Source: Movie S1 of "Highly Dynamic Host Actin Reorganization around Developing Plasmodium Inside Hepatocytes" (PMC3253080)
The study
The authors infect human hepatoma cells (Huh7) with sporozoites of the rodent malaria parasite Plasmodium berghei and use live imaging to follow the host cell's actin and microtubules while the parasite develops inside a parasitophorous vacuole.

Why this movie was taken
It is the recording of the tubulin line. The Huh7 cells stably express mCherry::α-tubulin (red), which incorporates into host microtubules; the parasite expresses GFP (green). No drug or knockdown is described for this movie. Three panels show the same field: left, colour merge; middle, a single channel in grey, which by its appearance is mCherry::α-tubulin; right, the other single channel in grey, which by its appearance is GFP parasite. Widefield fluorescence, 63× objective, one image every 20 s. The printed clock gives hours post infection (h p.i.), from 13.70 to 13.93, about 14 min in 42 frames. Scale bar 10 µm.

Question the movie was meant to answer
What, if anything, does the host tubulin signal do around the parasite during the recording?

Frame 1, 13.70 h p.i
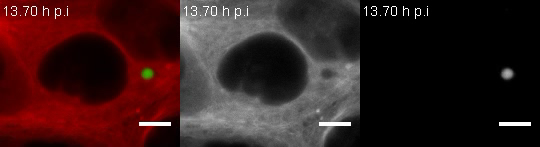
A Huh7 hepatoma cell is hosting a single *Plasmodium berghei* liver-stage parasite, which at 13.70 h p.i. has already lost the slender sporozoite shape and become a compact, GFP-positive, nearly round body 3–4 µm across, the size reported for wild-type parasites at 12–18 h (PMC2398788). It is still about a tenth longer than wide, along an axis pointing away from the nucleus. From other work, rounding belongs to the change into a trophozoite, which grows inside its parasitophorous vacuole before nuclear division begins. The vacuole membrane separates it from host cytoplasm, so host cytoskeleton can meet only the outer face.

Host microtubules grow and shrink within seconds to minutes. Imaging every 20 s can therefore catch tubulin gathering at, or clearing from, the vacuole, although mCherry::α-tubulin reports free dimers as well as polymer, and widefield haze blends the two.

At this moment the host network looks intact: fine fibres run through the cytoplasm, and tubulin is excluded from the large nucleus, whose margin is indented by cytoplasm on one side. The parasite lies a few micrometres from the nucleus in a tubulin-poor gap, as expected if it displaces cytoplasm, and a short, fainter extension of the gap runs about 1 µm past it on the side away from the nucleus. No distinct tubulin shell surrounds it. This is the baseline for asking whether tubulin later accumulates there.

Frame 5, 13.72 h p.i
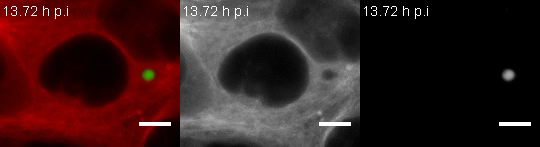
The host cell holds its baseline for these roughly 80 s: its microtubules neither gather at the parasitophorous vacuole nor clear further from it. The tubulin-poor gap still surrounds the GFP-positive parasite and keeps its short extension on the side away from the nucleus, with no distinct brighter rim. Parasite, nucleus and a compact tubulin-bright spot about 12 µm from the parasite all shift by about the same small amount, so the parasite is not being carried through the cytoplasm; this is field drift or slow movement of the whole cell.

The stable gap fits a vacuole that simply occupies cytoplasmic volume. The extension could be a fold or outgrowth of the vacuole or an organelle lying against it; no membrane marker tells these apart. Microtubules probably keep turning over around it, but individual ends cannot be followed in this dense, hazy network. A few filaments could touch the vacuole unseen, so only a marked tubulin build-up can be ruled out so far. The parasite's size is also unchanged, as expected, since liver-stage growth takes hours.

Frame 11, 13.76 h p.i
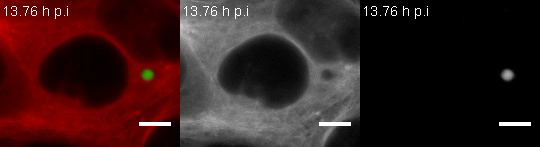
The host cell again leaves its microtubules where they were around the parasite: over these two minutes the tubulin-poor gap keeps both its body, matched to the GFP-positive parasite, and its short extension away from the nucleus, and no lasting rim or bundle forms at the vacuole. The parasite and its gap keep together within a fraction of a micrometre, giving no sign that motors are hauling the vacuole along the network. Two minutes is long enough for many microtubule ends to grow and shrink, so the steady pattern probably reflects balanced turnover rather than a frozen network.

The extension's persistence makes a passing vesicle unlikely. The parasite's own GFP outline is drawn out slightly toward it, so parasite or vacuole may occupy at least its base.

Away from the parasite, a faint tubulin thread runs from the nuclear indentation across the nuclear area and persists throughout. It is probably a few microtubules in a groove of the nuclear envelope, or passing above or below the nucleus. In other cells, envelope invaginations have a cytoplasmic core that can contain microtubules (PMC9243388), and widefield superimposes depths. Nothing links this thread to the infection.

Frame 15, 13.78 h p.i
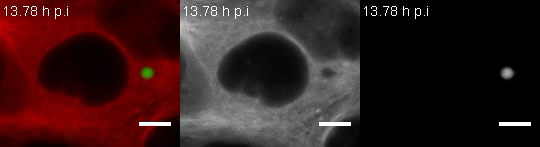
The host cell still makes no visible tubulin response to the parasite: over about 80 s no rim or bundle builds at the vacuole. The tubulin-poor gap keeps its body around the parasite, and its extension away from the nucleus is now sharper, tapering to a point about 1 µm beyond the parasite. The GFP outline tapers the same way, about 10% longer than wide, so the parasite or its vacuole probably reaches into the base of the extension. This could be a remnant of the elongated sporozoite form or a passing deformation; one parasite cannot tell.

Nucleus, parasite and gap mostly shift together, so the vacuole nearly keeps its place in the cytoplasm. Whatever holds it there, whether crowding by the surrounding network or attachment to it, cannot be told from position alone.

The faint thread over the nucleus keeps its course from the indentation and ends near the same small spot, with only flicker in brightness. A single dynamic microtubule would probably have grown, shrunk or swung aside in this time, so the fixed path slightly favours tubulin lying in a fold of the nuclear envelope, although a stabilised microtubule could look the same.

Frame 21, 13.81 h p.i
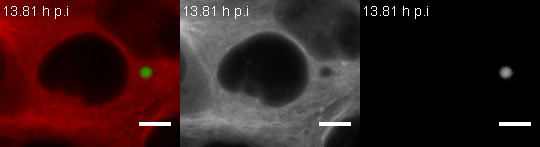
The host cell still mounts no visible tubulin response, but the GFP-positive parasite and its tubulin-poor gap now drift together about 0.4 µm closer to the nucleus over two minutes, in steps mostly in the same direction. A tubulin-bright spot near the cell margin, beyond the parasite, comes closer to the nucleus by a similar amount. The cytoplasm on this side of the nucleus may therefore be shifting as a piece and taking the vacuole with it, which needs no motor pulling on the vacuole itself. A short directed move along microtubules would look similar, and the rate, about 0.2 µm per minute, is far below typical motor-driven runs.

Microtubules neither form a lasting rim or bundle at the vacuole nor clear further from it, and the gap's extension away from the nucleus is still present, though weaker by the end.

The thread over the nucleus dims and sharpens but keeps its general path and end spot, so it still cannot be assigned to either an envelope fold or a stable microtubule. Nearly seven minutes without tubulin build-up now argue against a persistent microtubule cage at this vacuole, though brief or thin contacts could escape widefield imaging.

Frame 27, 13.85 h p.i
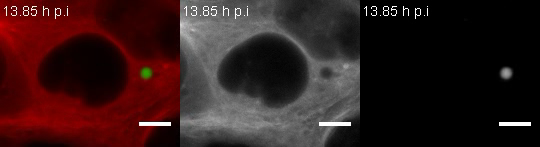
The parasite rounds up during these two minutes: its GFP outline, until now drawn out away from the nucleus, becomes equally wide in all directions, and the tubulin-poor extension on that side grows fainter without quite vanishing. The vacuole may be relaxing toward a sphere. A slow change of focus could contribute, because the compact tubulin spot about 12 µm from the parasite fades over the same frames while another near the cell margin sharpens.

The host cell still builds no tubulin rim or bundle at the vacuole. The slight approach to the nucleus has paused, and the parasite holds the nearer position rather than returning. Sustained motor-driven hauling should have carried it farther, so a brief shift of local cytoplasm is the simpler reading.

The spot near the cell margin, roughly 7 µm from the parasite on the side away from the nucleus, has been present since the start and now becomes more compact. It could be a short bundle, a fold of cytoplasm or an aggregate. It does not reach the vacuole, so nothing makes it a response to infection.

The thread over the nucleus flickers but keeps its end spot, leaving its identity unresolved.

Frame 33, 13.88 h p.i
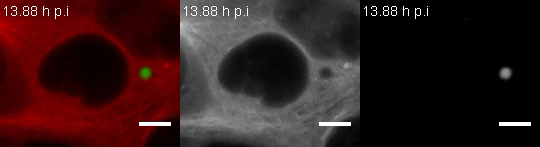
The vacuole loses the rest of its extension: by the end the tubulin-poor gap is close to round, with only a trace of the extension left on the side away from the nucleus. The parasite's GFP outline had already rounded, so this fits an outlying part of the vacuole being withdrawn or a neighbouring organelle moving off. A focus change remains possible, since the distant compact tubulin spot has now faded into the cytoplasm and the gap itself looks darker than at the start.

The host cell still does not gather microtubules around the vacuole, and no shell or bundle forms. At most a small tubulin-bright point sits against the vacuole's edge, which could be a fibre passing by. The parasite moves slightly away from the nucleus and then closer again, ending about 0.8 µm nearer than at 13.70. The reversals fit shifting cytoplasm better than steady transport.

The tubulin-bright spot near the cell margin is more compact but does not extend to the vacuole and carries no visible GFP. Its persistence since the start makes a bundle, fold or aggregate more likely than a passing vesicle.

The thread over the nucleus strengthens only within its earlier flicker.

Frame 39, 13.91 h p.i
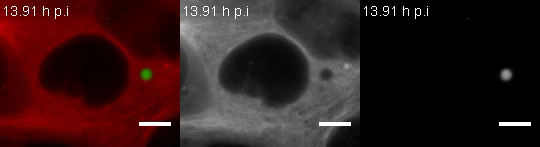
The host cell still leaves its microtubules unrecruited around the parasitophorous vacuole: over these two minutes the tubulin-poor gap stays round and matched to the GFP-positive parasite, with no shell or bundle. A small tubulin-bright point remains at one place on the vacuole's edge, possibly a fibre passing or touching it. The parasite holds its place, nearer the nucleus than at the start by about 0.8 µm, and moves no farther.

From about 13.90 a thin tubulin filament shows running from the bright spot near the cell margin, away from the parasite. It could be one or a few microtubules attached to or passing the spot, either newly grown or newly in focus. The spot is therefore at least alongside microtubules, but its filament leads away from the vacuole, so this is not recruitment to the parasite.

On the far side of the nucleus, the fine tubulin texture changes from frame to frame while the broad bands and the dense perinuclear region persist. That would fit microtubules turning over within a stable network, but noise and slight focus changes could produce the same texture.

The thread over the nucleus flickers around the same strength. Over nearly 13 minutes, any contact between microtubules and vacuole has been too sparse or brief to form more than a point.

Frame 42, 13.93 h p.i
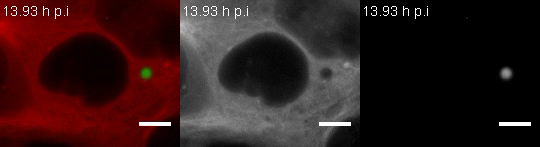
The host cell ends the recording with no visible gathering of microtubules around the parasitophorous vacuole. In this last minute the round tubulin-poor gap stays matched to the GFP-positive parasite without a shell or bundle, and parasite, nucleus and the tubulin-bright spot near the cell margin shift together by a few tenths of a micrometre. The thin filament leaving that spot, away from the parasite, is still there. The thread over the nucleus still only flickers, and its identity remains open.

Across about 14 minutes, the simplest reading is that the vacuole displaces cytoplasm while the surrounding network probably turns over normally. The parasite ends rounder and about 0.8 µm nearer the nucleus than it began, with its size unchanged, as expected over so short a time. Microtubules could still touch or anchor the vacuole sparsely, since widefield haze would hide single contacts.

This is one parasite at one stage, so it says nothing about earlier or later recruitment. It also cannot show whether the parasite needs microtubules, because none were perturbed. In HeLa cells, an hour of nocodazole or Taxol at 12 h did not impair *P. berghei* development, whereas 24 and 36 h parasites were sensitive (PMC8186485), which would fit little dependence at this age.

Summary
A Huh7 hepatoma cell houses a *Plasmodium berghei* liver stage, at 13.70 h p.i. a GFP-positive, nearly round body 3–4 µm across, inside a vacuole whose membrane should keep host tubulin outside. The vacuole displaces cytoplasm, so the tubulin signal dips where the parasite sits, while host microtubules fill the surrounding cytoplasm. That arrangement persists through 13.93 h p.i. without a tubulin shell or bundle forming. At first the parasite is about a tenth longer than wide, and the dip has a short extension in the same direction, away from the nucleus. The parasite's outline becomes round by about 13.85, and the extension fades to a trace by 13.88. The parasite keeps its size. It also comes about 0.8 µm closer to the nucleus, mostly between 13.78 and 13.81, and stays there. A tubulin-bright spot beyond it approaches the nucleus by a similar amount, which fits a shift of local cytoplasm better than sustained transport of the vacuole. The microtubules probably turn over normally, but individual ends cannot be followed here.

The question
Host tubulin does not visibly accumulate around the parasite; it remains locally depleted where the vacuole lies. Throughout, tubulin just outside the parasite stays at 92–95% of the level a little farther out, so a strong, lasting or repeated build-up is unlikely during this interval. For comparison, in the same study's actin movie (Movie S2) host actin around a parasite rises to about twice the local level within one frame and fades over three to four minutes, so imaging every 20 s would catch a tubulin event of that kind. The local changes seen are the loss of the extension, a gradual darkening of the dip, and at most a small tubulin-bright point at the vacuole's edge. Focus could explain the darkening. Free dimers and widefield haze could hide thin, brief or out-of-plane microtubule contacts. One parasite, without perturbation, cannot show what happens at other stages or whether microtubules matter.

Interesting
1. The parasite's GFP outline tapers into the tubulin-poor extension until about 13.82, rounds by 13.85, and the extension then fades. A remnant of the elongated form, or a vacuole outgrowth, may have been withdrawn; mobile membrane extensions are known from older liver stages (PMC5438358). A neighbouring organelle explains the taper less well. Confidence in the rounding is moderate, in its cause low, since focus also changes. Confocal z-stacks with vacuole-membrane and lysosome markers would distinguish these.

2. A faint tubulin thread crosses the nucleus from its indentation to a small fixed spot. It could be cytoplasm in an envelope fold or a stable microtubule above or below the nucleus. Its presence is fairly certain, its identity is not. A lamin marker with z-stacks, then nocodazole, would test this, with uninfected cells as controls.

3. A compact tubulin spot about 12 µm from the parasite fades between 13.70 and 13.88, while one near the cell margin sharpens and, from 13.90, shows a filament leading away from the parasite. Opposite changes in two spots suggest a slow focus drift, although a microtubule-organising centre or aggregate could also have moved or dispersed. Confidence in the changes is good, in any cause low. Z-stacks with a γ-tubulin marker would help.

